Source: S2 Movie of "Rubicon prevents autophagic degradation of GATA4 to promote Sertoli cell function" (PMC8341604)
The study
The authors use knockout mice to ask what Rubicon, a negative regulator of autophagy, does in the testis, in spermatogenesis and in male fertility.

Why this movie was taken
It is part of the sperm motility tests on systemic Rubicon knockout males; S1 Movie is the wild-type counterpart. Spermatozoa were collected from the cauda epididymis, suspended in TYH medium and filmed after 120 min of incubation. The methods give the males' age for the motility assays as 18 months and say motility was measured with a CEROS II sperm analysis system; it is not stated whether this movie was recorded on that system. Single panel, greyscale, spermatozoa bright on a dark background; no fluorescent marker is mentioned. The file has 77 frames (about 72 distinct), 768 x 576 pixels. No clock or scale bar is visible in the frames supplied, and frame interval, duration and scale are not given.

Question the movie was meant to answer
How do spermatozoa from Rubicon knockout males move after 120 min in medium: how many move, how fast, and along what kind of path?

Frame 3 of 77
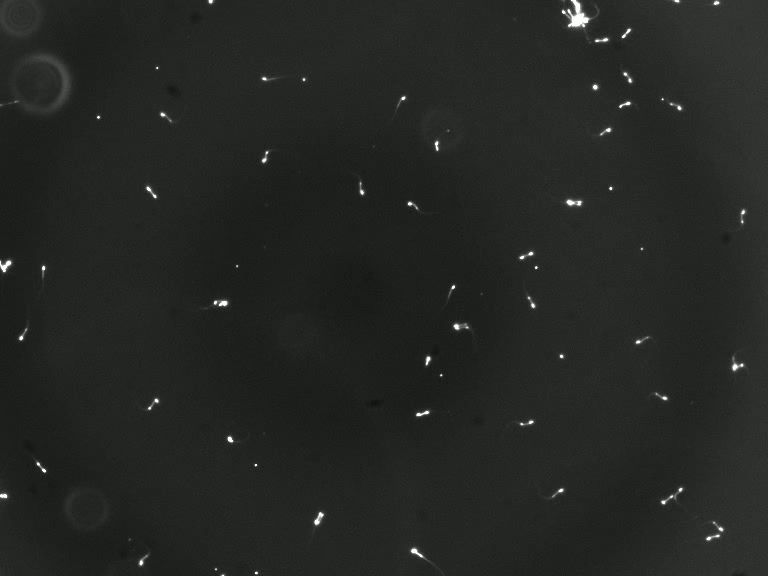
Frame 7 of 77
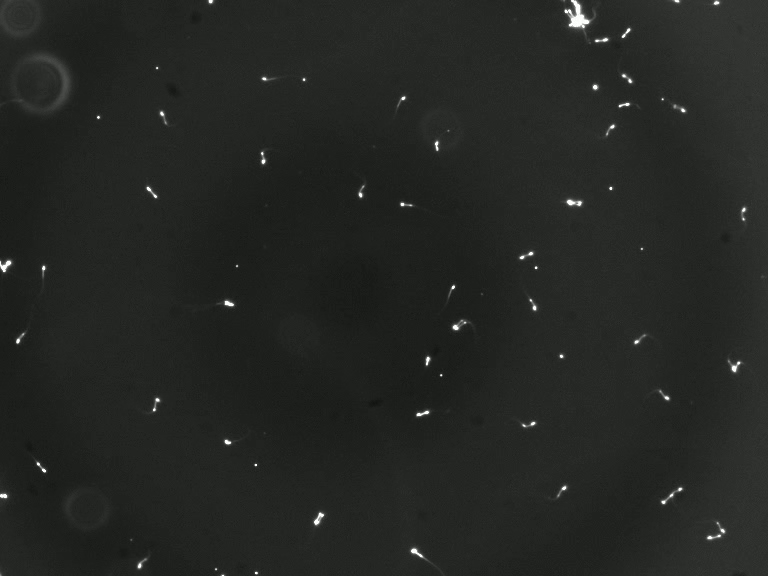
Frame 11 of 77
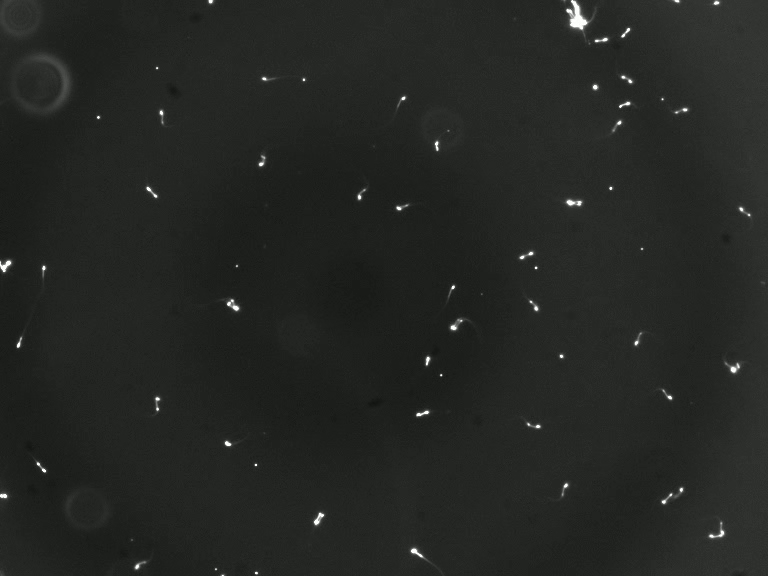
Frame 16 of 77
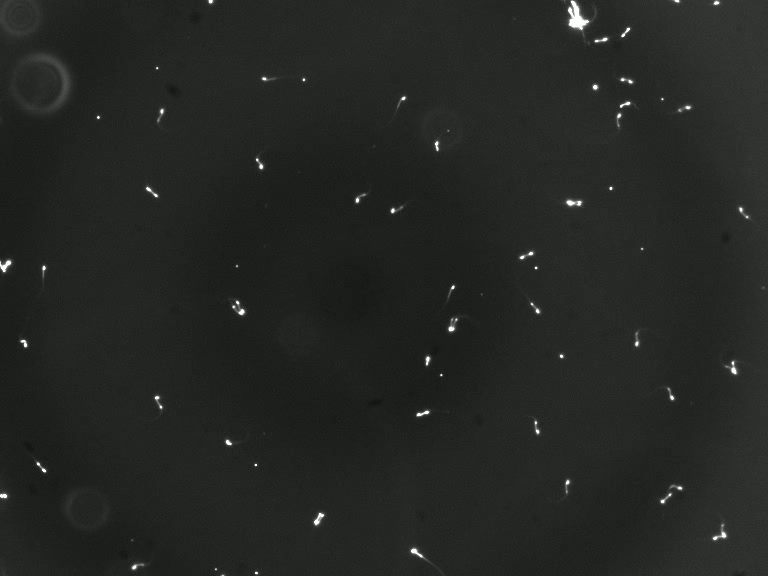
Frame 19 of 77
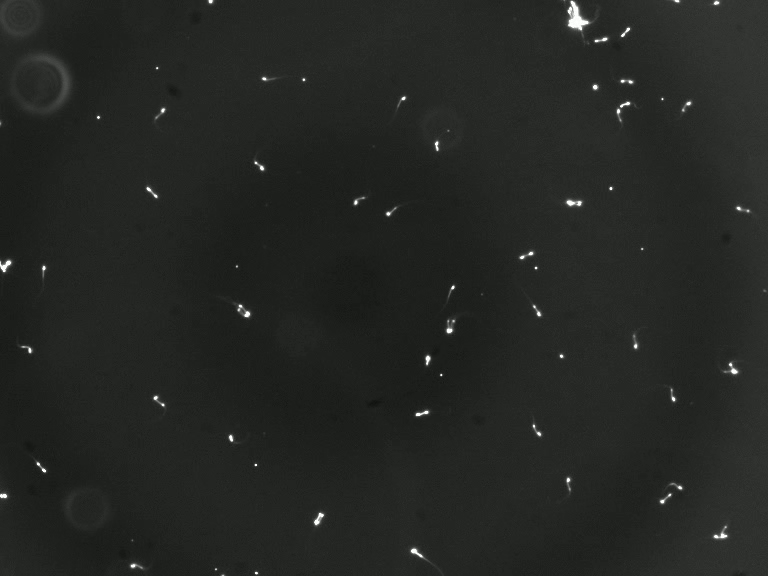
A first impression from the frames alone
Some 'rotating in place' sperm are swimming head-first round very small circles, not pivoting on a stuck head. The notes leave open whether rotators are tethered at the head or circling tightly. In the close-ups, the pair's joined heads trace a U: they shift one way, then sideways, then back, while the pair's axis turns roughly 200 degrees. At each stage the heads move in the direction they point. The midpiece ends sweep a wider arc around the same off-cell centre. The upper-left single sperm draws a similar head-first U in the same sense. A fixed-head pivot would keep the head at the centre of rotation. Here the centre lies beside the cell, which favours a live, strongly one-sided beat with forward thrust. A swimmer like this can have low net travel without weak force output, so net displacement could underrate these knockout cells.

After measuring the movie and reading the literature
Some rotating knockout sperm circle head-first, unpinned
In one knockout movie, 6 of 8 sperm or sperm groups that turn almost on the spot move their heads forward round small circles instead of pivoting on the head; 3 of 5 wild-type rotators also move head-first, and whether a loose tether holds them could not be tested.

Whether these sperm are free swimmers or loosely tethered, whether they roll, how hard they beat and whether Rubicon matters cannot be tested in two short clips. What can be tested is whether the head is the pivot.

S2 is a short loop: frames 43-77 replay frames 1-35, so frames 3-44 are one pass of 39 distinct frames.

Both named cells do what the first reader saw. The head-joined pair turns about 210 degrees and the upper-left single sperm 180-190, both counter-clockwise. Their rotation centres lie 5.8 and 6.1 px to the side of the head, with almost no axial offset. A simulated head, neck or tip pivot gives zero within 0.14 px. Circles fitted to the head path alone agree, at 5.8 and 6.0 px. The heads travel along their heading (cosines 0.95 and 0.96), and the midpiece ends sweep a wider arc. A rigid pivot on the head is excluded for these two.

Across the field, 11 of 19 analysed moving objects rotate. Eight stay nearly in place, and 6 of those 8 are clearly head-first. The other two have radii of 2.3 and 2.9 px and could be stuck by head or hook. Of three rotators on longer arcs, one is not head-first (cosine 0.67).

The proximal tail bends towards the centre in 9 of 11 knockout rotators and 3 of 4 wild-type ones measured, as a one-sided beat would give; three cells disagree. The centres barely move between halves of the clip, which a loose tether would also give. That rival stays open at about 25-30%.

Wild type shows the motion too: 5 of 29 objects rotate, and 3 of those 5 are head-first. It is not a knockout trait. The share is higher in the knockout field, but one field per genotype settles nothing.

The claim that force is not weak is unsupported. Rotators' heads move at 0.54 px per frame against 1.51 in five progressive knockout cells; tight turning or a weaker beat would both explain it.

The paper plots VAP, VCL and VSL in Fig 1F-H and no path shape; Figs 2, 3 and S1 add none. The nearest paper, PMC4354980, already describes circling by non-rolling mouse sperm and separates it from tethered spinning. Kif9 mutants show circling with reduced VAP, VSL and VCL (PMC7136151), so the published values cannot separate circling from weak beating. What remains new is small: head-first circlers occur in a Rubicon-null sample.

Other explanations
1. Rigid pivot on a stuck head, neck or hook. For: spinning about the base of the head is described for mouse sperm (PMC4354980). Against: predicts lateral offset 0.0 +/- 0.14 px in simulation; measured 5.8 and 6.1. Under 5% for the named cells; about 50% for tracks 25 and 26.
2. Loose tether or strand letting the head orbit a point. For: PMC4354980 reports loose, reversible tethers and a spinning joined duo; fitted centres hardly move; radii run continuously down to near-pivot. Against: no anchor visible; the centre is lateral, with motion along the heading. About 25-30%. Untested.
3. Tail stuck far from the head. For: the far tail is too dim to trace. Against: the visible tail turns with the cell. About 5%.
4. Replay, duplicate or compression artefact. Excluded: 39 distinct frames in one pass, still cells stable to about 0.1 px.
5. Flow or drift. Excluded: still cells stay put, and both senses occur in one field.
6. Effect of Rubicon loss. For: 11/19 against 5/29 objects. Against: wild type does it too; one field each. Undetermined.

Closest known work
Nearest: PMC4354980 (opened; Babcock 2014). Non-rolling wild-type mouse sperm swim in circles, direction set by which cheek faces down, radius attributed to beat asymmetry; tethered 'spinning', including a head-joined duo, is described separately. Same: circle-versus-spin distinction, both senses, joined cells. Differs: no Rubicon, longer high-speed records. Left as new: only that rotators in a Rubicon-null sample include head-first ones.
PMC7136151 (opened in part; KIF9): mutant mouse sperm with asymmetric waveform swim in circles, with VAP, VSL and VCL all reduced and percent motile normal. Same: circling goes with low CASA velocity. Differs: gene; waveform measured.
PMC9502204 (opened in part; CABYR): states that absence of rolling gives circular mouse sperm paths. Differs: gene, holography.
PMC5680276 (abstract only): head-tethered human sperm rotate through second-harmonic beat asymmetry; the pivot rival.
One Rubicon sperm-motility search returned only the source paper on Rubicon.

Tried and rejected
Wrong central pair first: track 1 at (249,308) travels 52 px and is not a rotator. Second pass as a repeat: it is a replay. Track 30, a clump, was in the first rotator list and fails the uniform test. My earlier wording 'most on-the-spot sperm, radius about a midpiece or less' is narrowed to 6 of 8, since three other rotators travel 20-24 px on larger arcs. My earlier statement that the lower published VCL shows a deficit beyond circling is withdrawn: Kif9 circlers also have low VCL. Centre drift as a tether test: does not discriminate. Head-shape heading for the merged pair: unreliable. Yaw period: not robust. Flicker: only suggestive. Radius by genotype: P = 0.09 (11 and 5), not claimed. Scale: uncertain (about 1.7 to 2.6 um/px), so pixels are used. Objects lacking a measurable axis and some edge cells are outside the counts.

